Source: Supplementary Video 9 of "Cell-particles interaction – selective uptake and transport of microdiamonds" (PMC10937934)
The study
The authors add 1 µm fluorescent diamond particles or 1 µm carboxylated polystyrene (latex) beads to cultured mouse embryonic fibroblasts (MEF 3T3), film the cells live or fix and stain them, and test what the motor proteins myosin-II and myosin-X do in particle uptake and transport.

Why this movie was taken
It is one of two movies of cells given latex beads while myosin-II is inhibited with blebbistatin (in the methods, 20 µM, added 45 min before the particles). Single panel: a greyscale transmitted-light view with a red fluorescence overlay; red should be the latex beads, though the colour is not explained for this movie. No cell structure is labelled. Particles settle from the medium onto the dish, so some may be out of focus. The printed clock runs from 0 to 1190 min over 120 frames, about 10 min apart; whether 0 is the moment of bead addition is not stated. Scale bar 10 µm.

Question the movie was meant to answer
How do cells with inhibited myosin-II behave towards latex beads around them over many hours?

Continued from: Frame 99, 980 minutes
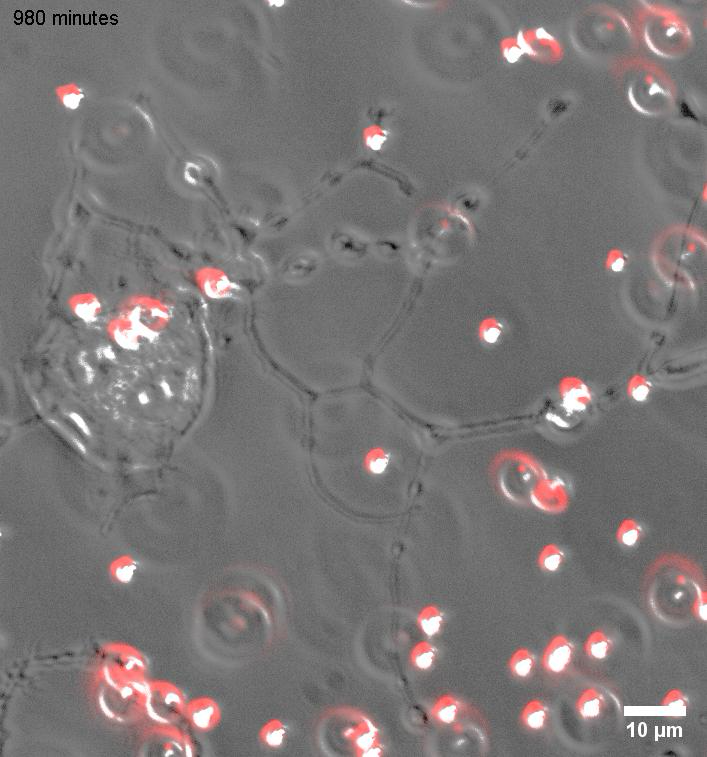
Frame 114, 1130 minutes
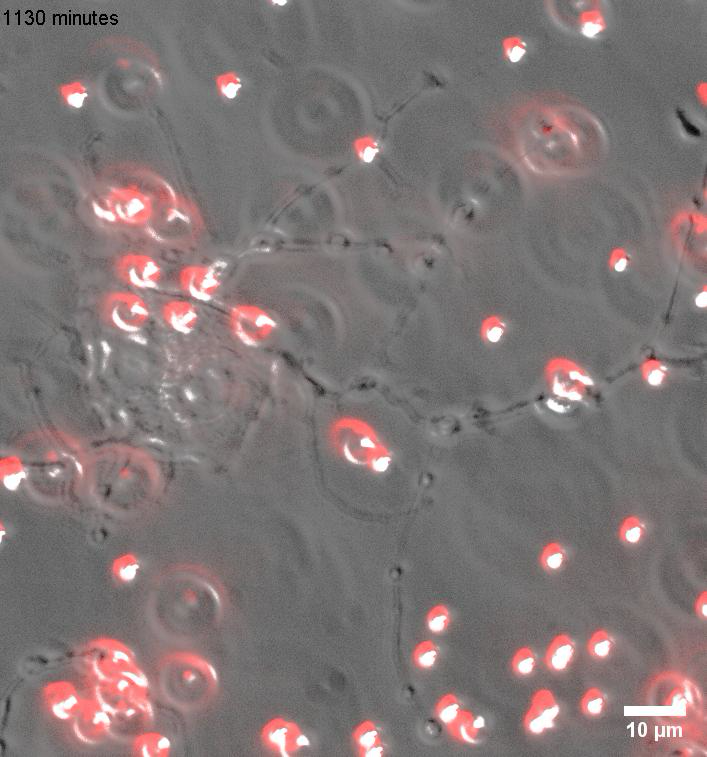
The rejoined cell respreads toward the strand that delivered the last bead. From 1030 min its taut edges give way to a thin, granular sheet that fills the corner along that strand, and the cell reaches roughly 40 µm across by 1060-1080 min, then narrows. Actin assembly probably drives the advance, another spread-and-withdraw cycle without a stable rear. Flattening exposes two smooth, round outlines side by side, each about 8 µm wide with inclusions resembling nucleoli, visible from about 1000 min and staying as a pair. They are probably two nuclei, as expected for a cell whose division failed, though no nuclear label confirms it.

The strand bead stops at the arm junction and stays there throughout, so inward movement ended at the margin. The paired beads spread apart as the sheet flattens, so their pairing was not permanent. By 1130 five beads lie along the upper margin and strand; one may have shifted about 7 µm inward since 1060, though exchange is possible. None clearly moves toward the cell centre, where ingested particles often collect in other cells, which favours surface capture over proven uptake.

The network keeps remodelling: a cross-link thins and breaks up, while a new branch appears by 1100 beside a persistently held bead.

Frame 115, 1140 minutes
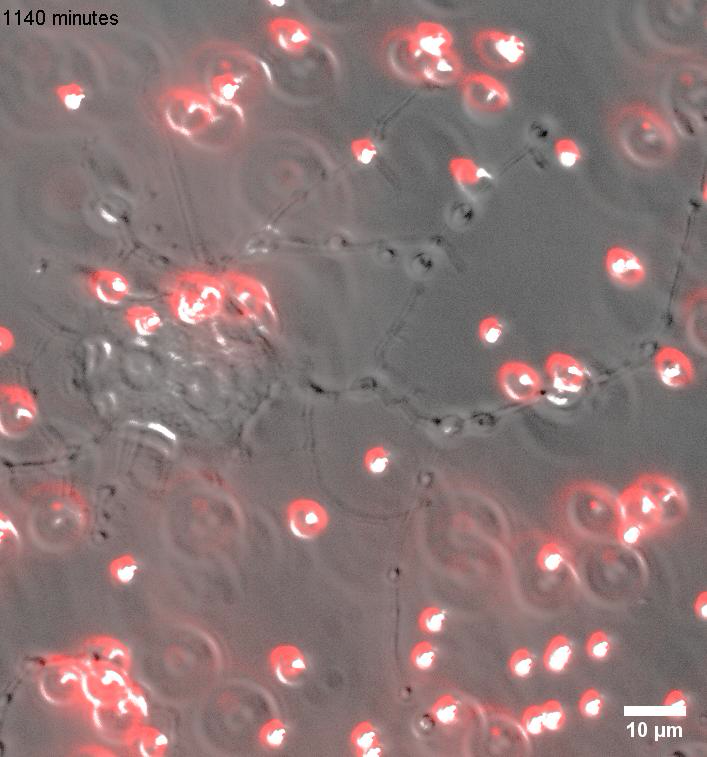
The rejoined cell starts to withdraw its sheet again, becoming a more compact, granular body about 30 µm across. Its lower edge becomes a bright, inward-curving arc and shifts a few micrometres toward the centre, probably drawn by membrane tension and residual contractility between anchors that still hold. The two rounded outlines still lie side by side in the body without bead signal. They are probably two nuclei, as a failed division would leave, but with no nuclear label binucleation remains likely rather than proven.

The beads on the upper margin rearrange instead of moving to the centre. The bead at the arm junction seems to leave its place, and a blurred one now sits about 4 µm away, possibly lifted as the edge thickened. The strand's base also loses contrast here, so the membrane under that bead probably moved or detached. Exchange is possible across 10 min, and uptake is still unshown. Beads at the distal branch and strand persist, supporting attachment there.

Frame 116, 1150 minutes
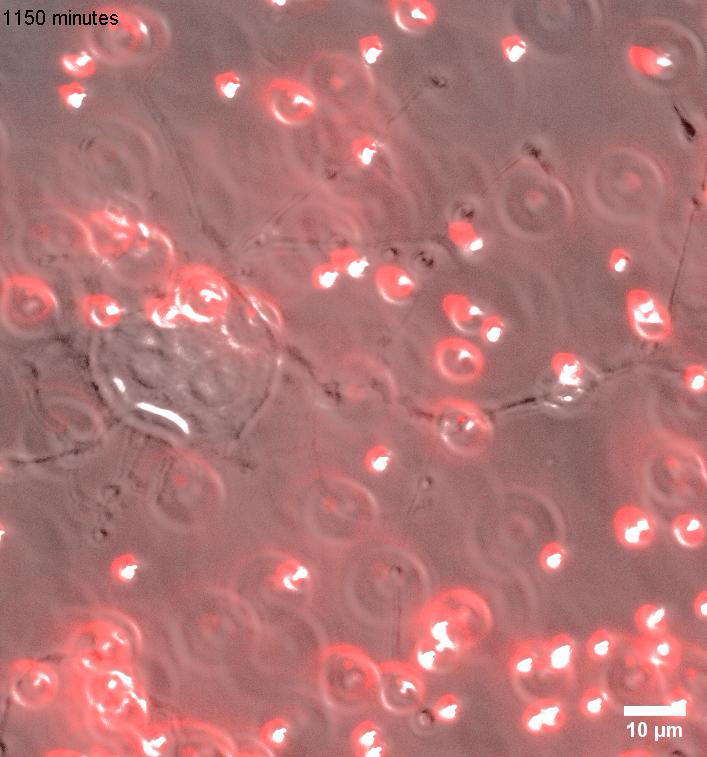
The rejoined cell goes on rounding up, with its body becoming a smoother oval about 30 µm across and its lower edge a thicker, brighter arc, so sheet withdrawal is still under way. Cortical and membrane tension, perhaps with residual myosin-II activity, probably pull the loose margin in. The anchored arms do not follow, as expected if adhesions release poorly: the left tether and the long strand both remain. Two internal outlines stay faintly visible, so binucleation is still only likely.

The upper-margin beads shift about 3–4 µm as the edge contracts, one now closer to the blurred bead near the arm junction. Passive carriage by the membrane could explain this, and none clearly reaches the centre.

On the neighbour's strand, one of two adjacent beads disappears while the other stays beside a bright swelling, so stable attachment is supported only for the second. Several beads on bare dish are just as still, so stillness alone does not show cell binding, and uptake remains unproven.

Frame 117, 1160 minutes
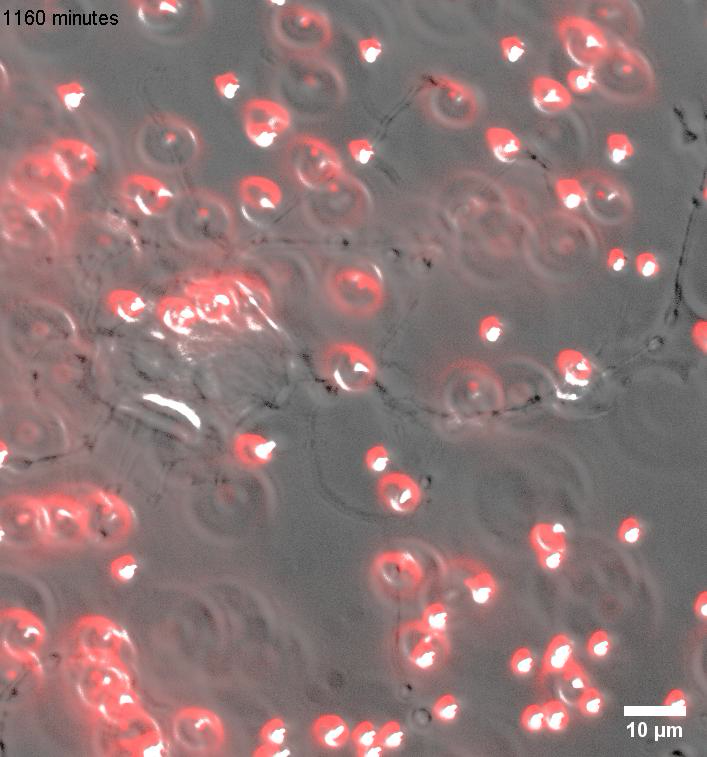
The rejoined cell stops rounding up and slackens, with its smooth oval rim giving way to a lower, irregular outline that widens toward the long strand. This looks like the start of another spreading phase, probably as cortical tension falls and actin assembly refills the corners between anchors, although a focus change could hide part of the rim. The bright lower arc persists, with a thin, faintly streaked margin beyond it that could be new sheet or retraction fibres. The two internal outlines are less distinct, so this frame adds nothing for binucleation.

The upper-margin beads shift together by about 2–3 µm toward the strand side, beside bright parallel folds, as expected if the moving membrane carries them. None enters the cell centre, so uptake is still unshown.

The bead beside the strand's swelling stays with it, supporting attachment. The bead near the distal branch point is gone, so my earlier case for lasting attachment there was too strong. New beads beside the body and strand base may simply have drifted in.

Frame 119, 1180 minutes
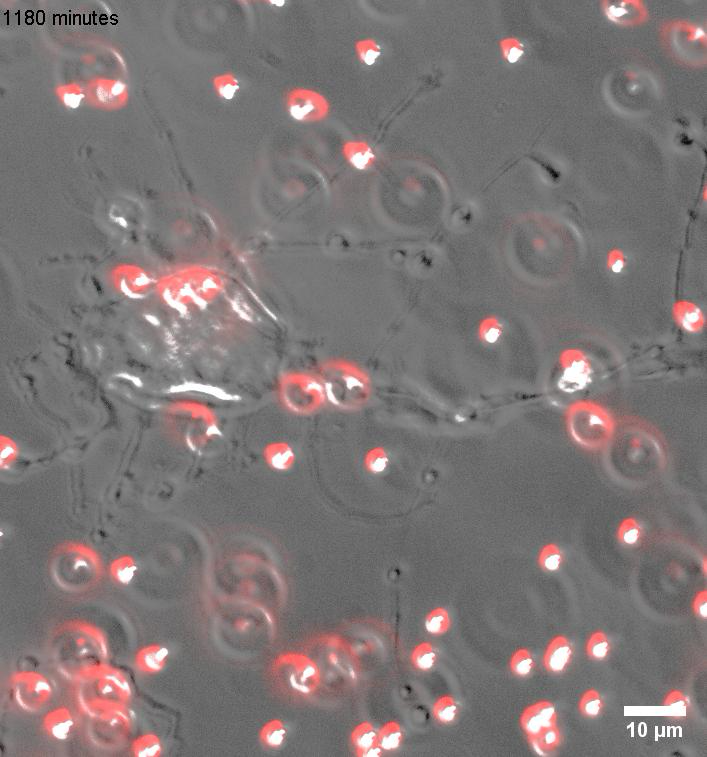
The rejoined cell shifts a few micrometres toward its upper anchors without spreading. Its lower edge forms a longer, flatter bright arc at 1170 min, which lies nearer the upper margin by 1180, and the body stays about 30 µm wide, so the respreading I expected at 1160 did not develop. Tension between anchors, with residual myosin-II activity possible, probably sets this shape; the tethers below stay behind, fitting poor release.

The upper-margin beads move about 3-4 µm in the same direction and stay at the edge, as expected if membrane carries them. Bright granules over the body mostly lack bead signal, so they are probably vesicles or folds; uptake is still unshown.

Many beads crowd the lower edge at 1170, but most are gone by 1180, indicating contact without capture. The bead at the strand base was also transient: it is absent at 1170 and two appear at 1180. The bead beside the strand's swelling persists, supporting attachment there.

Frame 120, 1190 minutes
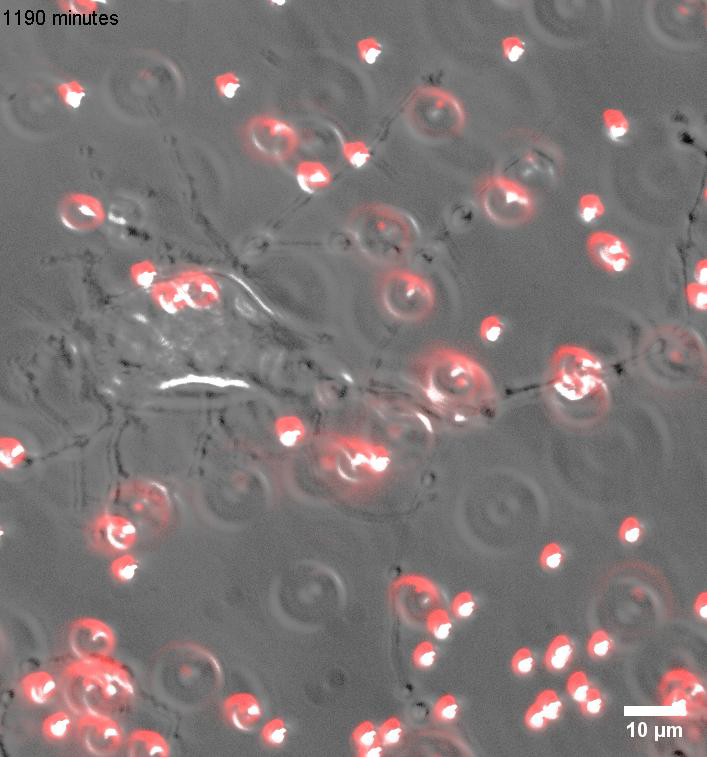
The rejoined cell ends the movie still held between its old anchors. Its body slackens slightly, and the corner toward the long strand looks filled by thin, granular sheet again. Actin assembly probably drives this, though the sharper, darker strands suggest a focus change that could exaggerate it. The lower edge remains a bright, taut arc and shifts only about 1 µm, so tension between anchors persists.

The upper-margin beads now resolve into one beside a touching pair, about 2 µm nearer each other, and still lie at the edge. The two beads at the strand base and the one below the arc are gone, so those contacts were transient. The bead by the strand's swelling probably remains, but blurred beads now overlap it.

Across nearly 20 hours, this blebbistatin-treated cell could spread, move, and bind and carry some beads, yet it divided unsuccessfully and kept poorly released arms. Internalisation was never demonstrated, and without an untreated control here, the movie cannot assign these behaviours to myosin-II loss.

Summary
A fibroblast spreads by assembling actin at its edge and gripping the dish through adhesions, while myosin-II normally tensions the cortex, closes the division furrow and releases the rear. Here a rounded mitotic cell furrowed at 30-50 min, before either daughter spread. One daughter then spread and became arborised by 220-290, while the other stayed mostly round. At 300-310 the two merged into a single body, probably through a bridge that was never cut, and two probable nuclei are visible in it from about 1000 min.

From about 440 to 1190 min this rejoined cell alternated spreading with compaction, travelled from 490 to 630, and reversed by 680. Long, branched arms persisted behind it, as expected if adhesions release poorly. Its taut, inward-curving edges show that some tension remained, possibly from membrane tension or residual myosin-II.

The cell drew two beads to its edge by 540 min and towed one of them, which lay over the body by 650. It pulled another in from the dish by 740 and received one along a strand from 860 to 980. The last beads sat at its upper margin, not its centre.

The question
The movie answers partly. The cell can still contact, apparently bind and move latex beads: two move 9-10 µm to its edge at 500-540 min, one shifts from dish to body at 720-740, two pair over it by 800, and one moves about 11 µm along a strand by 940 and then swings with the strand's root to 980. Many other contacts are transient, as at 1170-1180, and beads on bare dish can be equally still. Sparse capture persists, but internalisation is never shown: beads within the outline at 680 could lie on top, and those at 1140 and 1190 remain peripheral.

The paper's movie of an untreated cell with latex beads (Supplementary Video 7) also shows beads touching the cell's edges and tip and mostly leaving, with no clear uptake over 4 h. Sparse latex uptake therefore need not be due to myosin-II inhibition. That cell keeps a compact shape without long arms, whereas treated cells given diamonds (Supplementary Video 5) also trail beaded strands, which fits the arms being a drug effect. These are single cells over different times. The other blebbistatin and latex movie (Supplementary Video 8) films the neighbour in the same dish area at the same time, so the two movies are not independent experiments.

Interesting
Late reversal of division (50, 290-310 min): the daughters rejoin about four hours after furrowing, so a furrow can form and hold under the drug without the division being completed. Merging is fairly certain; the open bridge and two nuclei are probable. In the companion movie the neighbour rounds up by about 770 min and furrows by 830, so furrowing recurs; residual or declining drug action is one explanation. Membrane, nuclear and midbody labels, plus photobleaching across the bridge, would test it.

Inward bead movement that stops at the margin (500-540, 860-980, then to 1130): retrograde actin or membrane flow, or a shortening and swinging strand, may deliver beads without internalising them. Movement is certain; its mechanism is not. Actin and membrane labels, quenching of external beads and myosin-X knockdown could separate these steps.

Persistent, swollen strands (680, 1140): the travelling cell leaves a network that breaks up in places, carries rounded swellings and sometimes holds beads. The swellings could be tension-related beading or migrasome-like structures; the latter is a guess. Tetraspanin-4, tubulin and adhesion markers, with drug washout, would test whether the strands stay connected and whether restored contractility retrieves them.

